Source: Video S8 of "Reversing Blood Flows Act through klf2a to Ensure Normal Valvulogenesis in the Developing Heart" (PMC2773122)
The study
The authors change blood flow in the embryonic zebrafish heart with drugs, temperature, morpholinos and mutants, film the beating heart at high speed, and test what flow between atrium and ventricle does in heart valve development.

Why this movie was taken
It compares beating hearts of living embryos at 96 hours postfertilization (hpf). The conditions appear one after another: untreated wild type first (label "96 hpf WT"); by the caption, also fish exposed to lidocaine, a sodium channel blocker used to slow the heart; last, lidocaine at 31-55 hpf plus elevated temperature (34°C in the text), used to raise heart rate again. Greyscale, single panel; A, atrium; V, ventricle. The stain is probably BODIPY-ceramide, and the frame rate probably 151 per second (confocal, 256×256 pixels), from the methods; the caption does not say. The printed clock is in ms and may restart with each condition. Scale bar 50 µm.

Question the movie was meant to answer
What do the atrioventricular valve region and the blood flow across it look like at 96 hpf in each condition?

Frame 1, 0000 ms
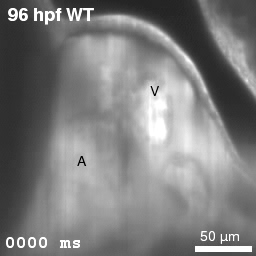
This is the two-chambered heart of a living wild-type zebrafish embryo at 96 hpf. Blood normally enters the atrium, crosses the atrioventricular (AV) canal into the ventricle and leaves through the outflow tract, driven by a myocardial wave that contracts the atrium first and the ventricle shortly after. Endocardium lines both chambers, and at this age the endocardial cells of the canal are normally forming valve leaflets that close when the ventricle contracts and limit backflow. Endocardial cells can sense flow, so the experiment asks whether slowing the heart with lidocaine, which blocks the sodium channels that support excitation, alters valve formation, and whether warming changes the outcome by raising heart rate again. This untreated heart is the reference.

The heart lies beneath a thin, curved body wall, with a dark gap between them that is probably the pericardial cavity. The atrium and ventricle sit side by side, so the canal should lie between them, where darker tissue separates the labelled regions, but no leaflet can be resolved with confidence. The intense patch in the ventricle could be packed blood cells or strongly stained wall. One frame cannot establish cardiac phase, flow direction or valve competence; those need movement over a full beat.

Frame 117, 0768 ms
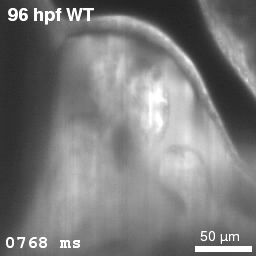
The wild-type heart fills its ventricle three times and opens and closes its atrioventricular (AV) canal with each beat. The ventricular lobe next to the atrium swells within about 50 ms, is widest near 55, 370 and 675 ms, and empties over the next 100 ms or so; at 768 ms it is mid-emptying. This sets the beat at about 310 ms, near 190 per minute. Each swelling is probably driven by atrial contraction, because part of the labelled atrium dims as the ventricle widens.

Two dark tissue flaps flank the canal and are probably valve leaflets. In other zebrafish, ceramide dye labels blood plasma and valve leaflets are present from about 72 hpf (PMC8794269), so dark, moving tissue against bright blood is what leaflets should look like. As the ventricle fills (331-344 and 649-675 ms) both flaps taper into it with a bright stream of blood between them. Once filling ends they turn blunt and come together around a thin bright gap, and during ejection one lies across the junction. That is the action of a mobile valve, although the blurred view cannot exclude a slight leak. The intense patch on the far side of the ventricle also grows and shrinks with the beat, so much of it is probably blood.

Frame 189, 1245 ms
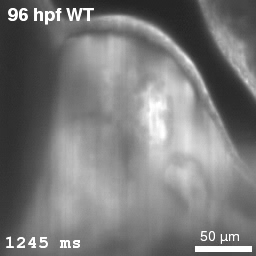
The wild-type heart repeats the same cycle with great regularity, at about 313 ms per beat or 190 per minute. It finishes emptying, then from about 940 ms the ventricle widens abruptly and is fullest near 990 ms. Its atrial-side lobe empties again by about 1100 ms and the rest by about 1165 ms. Part of the atrium dims over the same 40-50 ms in which the ventricle widens and the canal brightens, as expected if atrial contraction drives this filling.

The two dark flaps at the canal repeat their earlier movement. They taper into the ventricle on each side of a bright stream at 953-967 ms, draw together as filling ends near 1000-1050 ms, and stay blunt, one of them across the junction, while the ventricle empties. This repeat with each beat strengthens the reading that they are leaflets opened by atrial outflow and shut by ventricular pressure.

A small rounded structure on the far side of the ventricle is dimmest when the ventricle is full and brightest around 1100 ms as it empties. It is probably the outflow tract receiving ejected blood. No jet back into the atrium is obvious, though a small leak could be lost in the haze.

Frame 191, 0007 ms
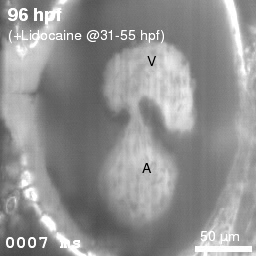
This is a different embryo, exposed to lidocaine from 31 to 55 hpf and imaged at 96 hpf, so about 41 hours after exposure ended. Any abnormality here is therefore probably a lasting consequence rather than acute channel block.

The heart hangs in a fluid-filled pericardial cavity roughly 170 µm wide, where the wild type had only a thin gap. This looks like pericardial oedema, common when embryonic hearts pump poorly, though a direct drug effect is possible. The atrium lies in line with the ventricle and tapers into a canal about 10 µm wide, suggesting a stretched or less looped heart, but the viewing angle also differs.

Granular contents, probably blood, run unbroken from atrium to ventricle. The canal is open at this moment, and no leaflet crosses it; the dark tissue flanking it is probably canal wall. An open canal is normal during filling, so backflow cannot be judged until the ventricle contracts.

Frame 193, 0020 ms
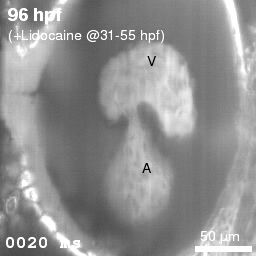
The atrium is contracting and pushing blood forward into the relaxed ventricle. In 13 ms the atrium narrows from about 70 to 59 µm, while the ventricle bulges outward and lengthens toward the atrium. Such opposite changes point to net forward flow, although single blood cells cannot be followed across the canal and movement through the focal plane could add to the size change. So this heart still contracts its atrium 41 hours after lidocaine ended, and its atrium and ventricle appear coordinated at this phase.

The AV junction shifts about 5 µm toward the atrium, probably because the shortening atrial muscle pulls on it as the filling ventricle pushes. The canal stays narrow but open, with blood continuous through it and its dark flanks moving with the wall. No separate leaflet swings into the ventricle, though a thin one could be missed. Valve competence awaits ventricular contraction.

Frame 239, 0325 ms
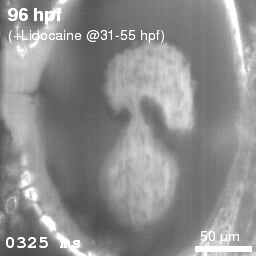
The lidocaine-treated heart completes a full beat and returns to nearly its 7 ms state, with the atrium again about 70 µm wide and already partway through its next squeeze. This first cycle takes roughly 317 ms, close to the wild-type rate, so by 96 hpf this heart is no longer slow.

The atrium finishes emptying by about 60-70 ms. The ventricle then contracts in order, its canal-side part fading by 126 ms while the outflow side stays full until later, as expected of a wave moving toward the outflow tract. A diffuse patch brightens beyond that side, probably the outflow tract receiving blood.

The blood column across the canal thins, then breaks or dims until about 232 ms. The flanking walls probably pinch the canal shut, since no leaflet swings across. The atrium refills meanwhile, by venous return, backflow or both; faint leakage cannot be excluded. Blood crosses again from about 260 ms, and the ventricle regains a little over a third of its lost area while the atrium is still swelling, which suggests early passive filling. The atrium peaks at about 83 µm near 300 ms and then contracts, so the last part of this filling is driven by the atrial kick.

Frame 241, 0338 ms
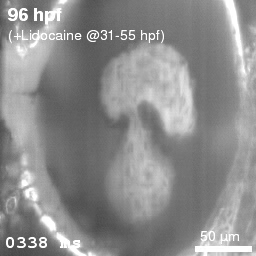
The atrium is midway through its second recorded contraction, topping up a ventricle that was already partly full. In 13 ms the atrium narrows from about 70 to 60 µm, continuing a fall from about 83 µm. The ventricle widens on its free side, and its lobe next to the canal lengthens by about 4 µm. This closely repeats the 7 to 20 ms step about 317 ms earlier, so the atrial kick takes the same course in both beats. Excitation therefore appears orderly, consistent with a lasting structural defect rather than a continuing rhythm problem.

The AV junction again moves about 4 µm toward the atrium, while the canal stays open at roughly 8-10 µm. Blood remains continuous through it, and the opposite size changes favour forward flow. The dark tissue on each side stays blunt and moves with the wall. A mobile leaflet should normally be swept toward the ventricle now, as the wild-type flaps were, yet none is visible, which supports poor leaflet formation. A thin or out-of-plane leaflet could still be missed, and this phase cannot test for backflow.

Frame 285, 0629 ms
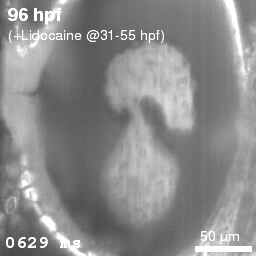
The lidocaine-treated heart goes through a second ventricular contraction, refills, and begins its third atrial kick, and the sequence matches the previous beat. By about 370 ms the atrium is smallest and the ventricle nearly full. The ventricle then empties from its canal side, while the outflow side stays full and bright through 483 ms and a diffuse patch reappears beyond it, so blood probably leaves through the outflow tract.

The atrium is already re-expanding by 444 ms, as the canal side of the ventricle empties. Venous return could explain this, but so could backflow, because a faint signal still bridges the narrowed canal. The narrowing involves the blunt flanking walls, with no distinct leaflet closing, so the seal remains doubtful but leakage is unproven.

By 576 ms a thin blood stream crosses again. Until about 602 ms both chambers grow together, the atrium to about 83 µm, while the ventricle regains about two-fifths of the area it lost; this part is passive filling, with venous inflow replacing blood that leaves the atrium. The atrium then narrows to about 71 µm by 629 ms as the ventricle expands faster, so the atrial kick is already driving the rest.

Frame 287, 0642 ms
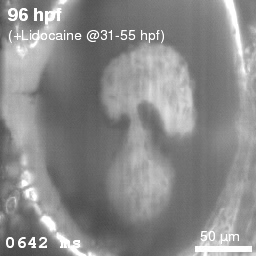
The atrium is midway through its third recorded contraction and adds blood to a ventricle that passive filling had already widened. In 13 ms the atrium narrows from about 69 to 59 µm and shortens slightly, while the ventricle widens from about 79 to 83 µm and its lobe beside the canal lengthens by about 4 µm. This again favours forward flow. The atrial kick comes about 302 ms after the last one, against 317 ms before; that difference is only about one frame interval, so the rhythm still looks regular.

The ventricle stays relaxed while the atrium squeezes, so the delay between chambers persists. In zebrafish an atrium-to-ventricle conduction delay is present from about 36 hpf, and the AV canal expresses connexins that form poorly conducting junctions (PMC8558220).

The canal moves about 4 µm toward the atrium and stays open at roughly 10 µm. The dark tissue bordering it remains blunt, probably folded wall, with no leaflet trailing into the ventricle. Three similar atrial kicks make a large mobile leaflet in this plane less likely, but leave backflow untested.

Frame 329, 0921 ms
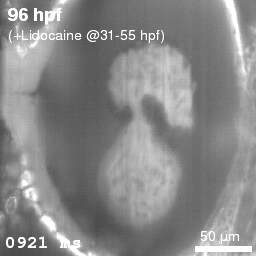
The lidocaine-treated heart completes a third ventricular contraction, refills passively, and has just begun its next atrial kick. The atrium finishes its squeeze by about 670-680 ms, about 53 µm wide, with the ventricle within a few percent of its fullest and the canal already reduced to a thread of blood. Canal narrowing therefore begins before the ventricle visibly empties, probably as contraction spreads from the atrium into the canal wall, though a blood column that thins as the atrium runs out would look similar.

The ventricle then empties from its canal side through 828 ms, its outflow side narrowing more slowly while the probable outflow tract brightens beyond it. The atrium meanwhile widens to about 70 µm, and only faint, diffuse signal lies between the blunt flanking walls. This fits venous refilling and a nearly closed canal, but slight backflow remains possible.

Blood crosses again as a thread by 868 ms. Both chambers then grow together until about 907 ms, when the atrium reaches about 82 µm, so venous inflow exceeds what the atrium passes on. By 921 ms the atrium has narrowed to about 75 µm while the ventricle keeps growing through a canal about 7 µm wide, which marks the start of active atrial emptying. Wall pinching again accounts for closure, with no mobile leaflet visible.

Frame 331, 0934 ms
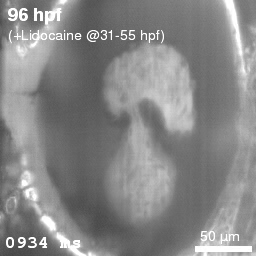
The atrium is well into its fourth recorded kick, squeezing blood into a ventricle already part-filled passively. In 13 ms the atrial body narrows from about 73 to 62 µm while the ventricle widens from about 74 to 80 µm. The ventricle also lengthens by about 5 µm both beside the canal and at its far lobe, so the added volume spreads through the whole relaxed chamber. Blood in the atrial neck forms streaks converging on the open canal, which fits fast flow, although streaks alone do not give direction.

This kick comes about 296 ms after the last, following intervals of 317 and 302 ms. The heart may have quickened slightly over these beats, but the drift is small against a sampling step of 13 ms.

The canal shifts a few micrometres toward the atrium and stays about 7-8 µm wide. Its borders remain blunt, with no visible leaflet swept forward; backflow is untested at this phase.

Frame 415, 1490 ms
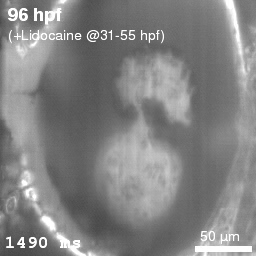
The lidocaine-treated heart goes through two ventricular contractions and starts refilling after the second. In each, the canal side empties first while the outflow side holds its blood, and the probable outflow tract brightens beyond it. This repeated order supports a preserved contraction wave. The present state matches that near 894 ms, two beats or about 596 ms earlier, and the latest atrial interval is about 297 ms. The rhythm has therefore settled at about 300 ms per beat, near 200 per minute, rather than quickening further.

While the ventricle is contracted, the re-expanding atrium forms a blood-filled point at the canal, with only haze beyond it. Pinched walls could stop venous blood there, but slight backflow would look similar. By 1490 ms the atrium is about 76-80 µm wide and still swelling, and a thin stream joins it to the relaxing ventricle. The blood's ragged ventricular edge may reflect early trabeculae, muscle ridges on the inner wall, though fast motion during scanning could also produce it. No mobile leaflet appears.

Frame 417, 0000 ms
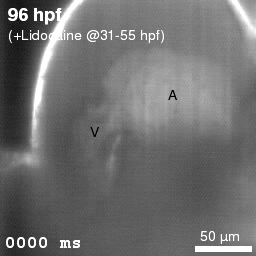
This is a different lidocaine-treated embryo, so the change from the last frame is not a step in the same heartbeat. Its label gives the same 31-55 hpf exposure and mentions no warming. The heart again sits in a wide, fluid-filled cavity, at least about 170 µm across, so probable pericardial oedema now appears in two treated animals and is less likely to be a quirk of one.

The atrium is full of blood and large, about 110 µm by 80 µm, while the ventricle beside it is dim and narrow, with only faint signal and a thin bright strand along its atrial side. The ventricle may be contracted and nearly empty while the atrium refills, or mostly out of focus. A persistently dilated atrium would fit poor forward transfer or backflow, but one frame cannot show that. The strand is probably wall or a narrow blood-filled space; calling it a leaflet would be premature. Neither canal opening nor flow direction can be judged yet.

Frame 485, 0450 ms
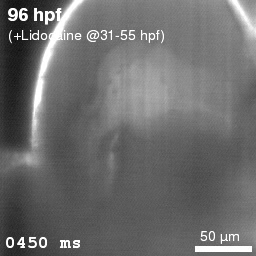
The atrium of this lidocaine-treated embryo contracts as a wave from its venous end toward the canal, and does so twice in this interval. The venous end empties first, near 40 and 430 ms, so one beat takes about 390 ms, or 155 per minute, slower than the previous treated heart. At 450 ms blood is packed into the canal-side half and the venous end is just starting to refill. At 79 ms, a later phase of the preceding beat, the venous end is bright again while the canal side is still emptying. The canal-side half stays dim until about 200 ms and refills by 250 ms, and the full atrium then waits until its next squeeze begins near 385 ms.

The ventricle broadens from about 80 ms, after the atrial squeeze, stays broad until about 200 ms and narrows by about 250 ms, fitting delayed filling and contraction. It stays dim throughout, so poor filling or focus is likelier than systole alone. The atrium is not persistently distended. The bright strand stays in place beside the ventricle but dims by about 40% near 265 ms as the ventricle narrows, as a small blood-filled space squeezed by the wall would, or wall leaving the focal plane; a leaflet seems less likely. Backflow could contribute to the late refilling of the canal side, but the canal is not clearly resolved.

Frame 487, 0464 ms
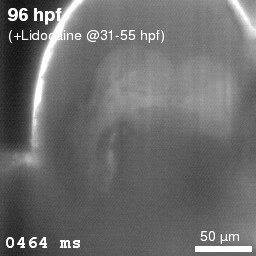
The contraction has now moved into the middle and canal-side half of this embryo's atrium, while the venous end has already relaxed and filled. In 14 ms the blood packed toward the canal dims and thins, and mid-atrium the lower wall draws in by roughly 15-20 µm. Over the same interval the venous end brightens and re-expands to about 70 µm, with a shallow notch between the two halves. This fits the wave proposed earlier and links 450 ms to the later phase seen at 79 ms.

The venous end refills before the canal side has finished emptying. Its blood could come from the veins, or the squeezed middle could push some backward within the atrium; without trackable cells these cannot be separated, and motion through focus may add to the change. The ventricle beside the strand stays dim with no clear widening, so forward transfer is not shown. The strand barely shifts, which still favours wall, and the canal remains unresolved.

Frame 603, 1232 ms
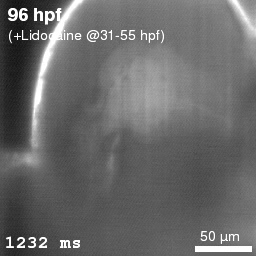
This embryo's atrium repeats the same contraction wave twice more and has again emptied its venous half, packing blood toward the canal. That state recurs near 450, 848 and 1232 ms, with 848 ms slightly later in the squeeze. One beat takes about 395 ms, near 150 per minute, slower than the other treated heart.

The dim ventricle beside the strand cycles with the atrium: it is broad at 583 and 980 ms, after each squeeze, and narrower at 715 and 1113 ms. This supports at least some forward transfer. By 583 ms the venous end and middle of the atrium have refilled while the ventricle is still broad, so that blood is probably venous. The canal-side half is different: it gains most of its blood between about 590 and 675 ms, just as the ventricle narrows, and its border swells a few micrometres. Backflow would produce this timing, but so would late relaxation of the last part to contract, or movement of the junction.

A faint path of blood runs from the atrium into the ventricle past a dark, blunt fold of tissue. The fold shifts with the beat but no thin flap swings open and shut. The strand stays in place and dims as the ventricle narrows near 655 and 1045 ms, which again fits a small blood space squeezed by the wall.

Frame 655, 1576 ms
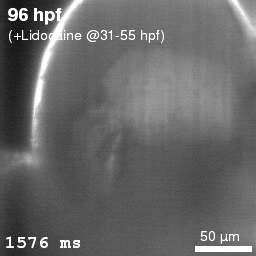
The atrium of this lidocaine-treated embryo relaxes, refills and then waits, full of blood, for its next contraction. By 1298 ms the wave has passed, with the venous end wide again and the canal-side half dim and thin. Blood spreads back into that half between about 1360 and 1450 ms, and the atrium then changes little through 1576 ms. Refilling is therefore followed by a pause of more than 100 ms; since the last squeeze began near 1180 ms and one beat takes about 395 ms, the next should be about to start.

The dim ventricle is broad at 1351 ms, after the atrial kick, narrows by about 1470 ms and looks rounder again by 1576 ms, before any new atrial squeeze. This suggests relaxation with some early passive filling, as in the other treated heart. The canal-side half of the atrium again fills, and its border swells, just as the ventricle narrows, then recedes slightly; late atrial relaxation or movement of the junction could explain this, but slight backflow is not excluded. The strand keeps its position and again dims during ventricular narrowing, near 1440 ms. The canal is only faintly visible and no swinging leaflet can be made out.

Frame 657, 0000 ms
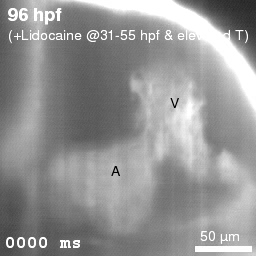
This third treated embryo received lidocaine plus warming, so the change is between animals, not within a beat. Warming speeds pacemaker firing, so it tests whether the earlier defects came from a slow heart and altered flow or from the drug itself; if rate matters, raising it should improve valve formation and pumping.

The ventricle contains bright blood, about 55 by 90 µm, with a dimmer far end and a ragged border that may be early trabeculae, unlike the dim ventricle of the previous embryo, though focus differs. One frame cannot show whether the ventricle is near its full or its emptied size. The atrium looks full, about 90 by 75 µm, and the chambers meet at an angle, which could mean better looping or a different view. Blood-like signal appears nearly continuous across their junction, so the canal may be open, but no leaflet is distinct. The bright spot beyond the ventricle is possibly outflow tract. A broad fluid space still surrounds the heart, so oedema probably persists. Rate and backflow need movement over a beat.

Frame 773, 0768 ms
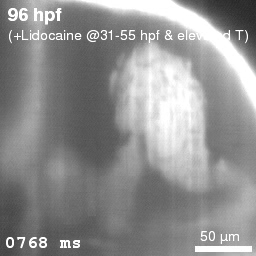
The atrium of this lidocaine-plus-warming embryo is finishing its squeeze and has filled the ventricle strongly. Its venous half is only starting to refill, while blood tapers through the canal side into a ventricle about 80 by 125 µm, from about 55 by 90 µm before the first kick.

The sequence has run twice and is ending its third filling. The venous end empties near 40, 384 and 728 ms, the canal side near 90, 435 and 780 ms as the ventricle becomes full, and the ventricle is smallest near 300 and 650 ms. One beat takes about 345 ms, near 174 per minute, so this heart is not obviously faster than the others when imaged. The spot beyond the ventricle brightens as ejection begins (from about 480 ms), supporting outflow tract. The wide ventricular stroke indicates effective transfer, and its repeatedly scalloped border strengthens the case for trabeculae.

Dark tissue at the canal moves as a valve should. A thin strip points into the ventricle along the inflow at 384-437 ms, meets dark tissue from the opposite side by about 460 ms, and a thin dark line then lies between the atrium and a tongue of ventricular blood through ejection to about 660 ms, before the strip opens forward again. These are probably leaflets, opened by atrial outflow and closed by ventricular pressure. No bright jet enters the atrium, though a slight leak could be missed.

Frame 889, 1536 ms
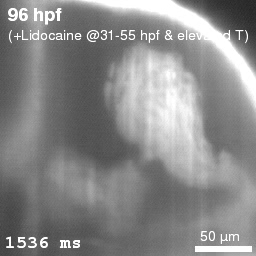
The lidocaine-plus-warming heart completes two more beats and has just begun ejecting again. The atrium has stopped squeezing and refills its venous half, while blood in the still-large ventricle merges with the brightening probable outflow tract. The beat stays near 345 ms. In both contractions the ventricle shrinks to a ragged remnant, smallest near 980 and 1340 ms, with its far end fading while signal remains toward the outflow side; this large stroke supports strong pumping.

The probable leaflets repeat their cycle. A narrow dark strip swings forward beside the inflow from about 1390 ms, while blood is still packed in the canal side of the atrium, and lengthens along the stream by 1470 ms. Atrial shrinkage alone therefore explains it poorly. A shorter dark flap meets it from the other side by about 1496 ms, and by 1536 ms dark tissue separates most of the atrium from a tongue of ventricular blood that points toward it, as if blood presses on a closed valve. This is mobile tissue of a kind not seen in the first lidocaine heart, although the view differs. No bright jet appears in the atrium, but a slight leak at the tip of the tongue cannot be excluded.

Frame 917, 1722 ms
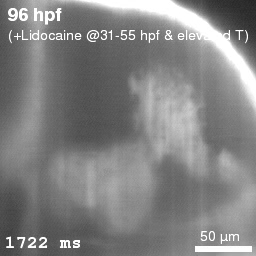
The lidocaine-plus-warming ventricle completes its ejection while the atrium refills. The ventricle shrinks from about 85 by 125 µm to 60 by 95 µm, mostly by 1669 ms, then starts to relax. Its far end recedes as blood streams along the outflow limb. The bright connection to the probable outflow tract later thins, and by 1722 ms the two signals have parted, as expected when ejection ends. A small side pocket of blood persists as the chamber shrinks around it, consistent with a recess between trabeculae.

The atrium grows to about 90 by 80 µm, chiefly in its canal-side half, which contracts last and so should relax last. A thin dark line separates it from the ventricular tongue throughout ejection, as in the two preceding beats, and is probably a closed leaflet seen edge-on; canal wall is the alternative. The tongue narrows without extending into the atrium, and no bright jet enters. This favours venous refilling against a mostly closed valve, although the line fades at the tip of the tongue, where the chambers nearly touch, and a slight or out-of-plane leak could be missed.

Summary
The zebrafish heart moves blood by contracting the atrium, then, after a delay, the ventricle, while the atrioventricular (AV) canal should limit return. At 96 hpf the wild-type heart beats about every 313 ms. Its ventricle is fullest near 55, 370, 675 and 990 ms, two dark flaps at the canal open and close with each beat, and a probable outflow tract fills as the ventricle empties.

The first lidocaine-treated heart sits in a wide fluid space and beats about every 300 ms (first interval 317 ms, then about 297). In each beat the atrium swells to about 83 µm, then squeezes (from near 300, 602, 907 ms). The ventricle empties from its canal side toward the outflow, and the canal narrows by its blunt walls, reopening near 260, 570 and 870 ms.

A second heart, apparently another treated animal, beats about every 395 ms. Its atrial wave travels from the venous end to the canal (450, 464, 1232 ms), and a dim ventricle widens after each squeeze.

The lidocaine-plus-warming heart beats about every 345 ms. Its ventricle fills strongly by 768 ms and empties by about 1680 ms with a large stroke.

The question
The movie answers much of this for valve motion, less for backflow. In the wild type, two probable leaflets taper into the ventricle around the inflow (331-344, 649-675, 953-967 ms) and come together as the ventricle contracts, with no obvious jet back. In the first lidocaine heart, blood is continuous across the canal at 325 and 934 ms, the flanking tissue stays blunt, and closure looks like wall pinching without a mobile leaflet; this suggests poor leaflet formation. Companion wild-type recordings show blunt canal tissue at 84 hpf and flaps at 120 hpf, so the treated canal resembles a younger stage. In other zebrafish, valves at about 72 hpf do not yet fully prevent backflow (PMC6831700). Here faint canal signal during ventricular contraction leaves it possible but unproven. In the second lidocaine heart the canal is only faintly seen, with a blunt fold and no swinging flap. The warmed heart again shows a strip that opens with inflow (384-437, 1390-1470 ms) and a dark line separating the chambers during ejection (1549-1680 ms), without an obvious jet. This fits improved valve formation when heart rate is raised, but single animals and differing views cannot prove rescue.

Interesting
1. The first treated heart's canal narrows before the ventricle visibly empties (about 680 ms). Its muscle may act as a sphincter, partly replacing leaflets, or the blood column may simply thin as the atrium runs out. The narrowing is clear; the mechanism is uncertain. Calcium imaging of canal muscle, with volumetric endocardial imaging, would show whether wall contraction closes it.

2. The warmed heart pumps strongly and has probable mobile leaflets, yet a broad fluid space remains. Oedema may persist after earlier poor pumping, or reflect a drug effect that warming does not correct. Confidence is low, with one animal and one plane. Daily measurements of stroke volume and pericardial area in lidocaine, warming-only and combined groups would separate these.

3. The first treated heart's ventricle regains roughly 35-50% of its lost area while the atrium is still swelling (for example by 602 ms), and the rest during the atrial kick. The early part may come from high venous pressure or ventricular recoil. In the wild type the ventricle barely widens before the kick, so this early filling may be abnormal, though the planes differ. Pressure recordings with volume imaging in matched animals would test whether treatment alters it.

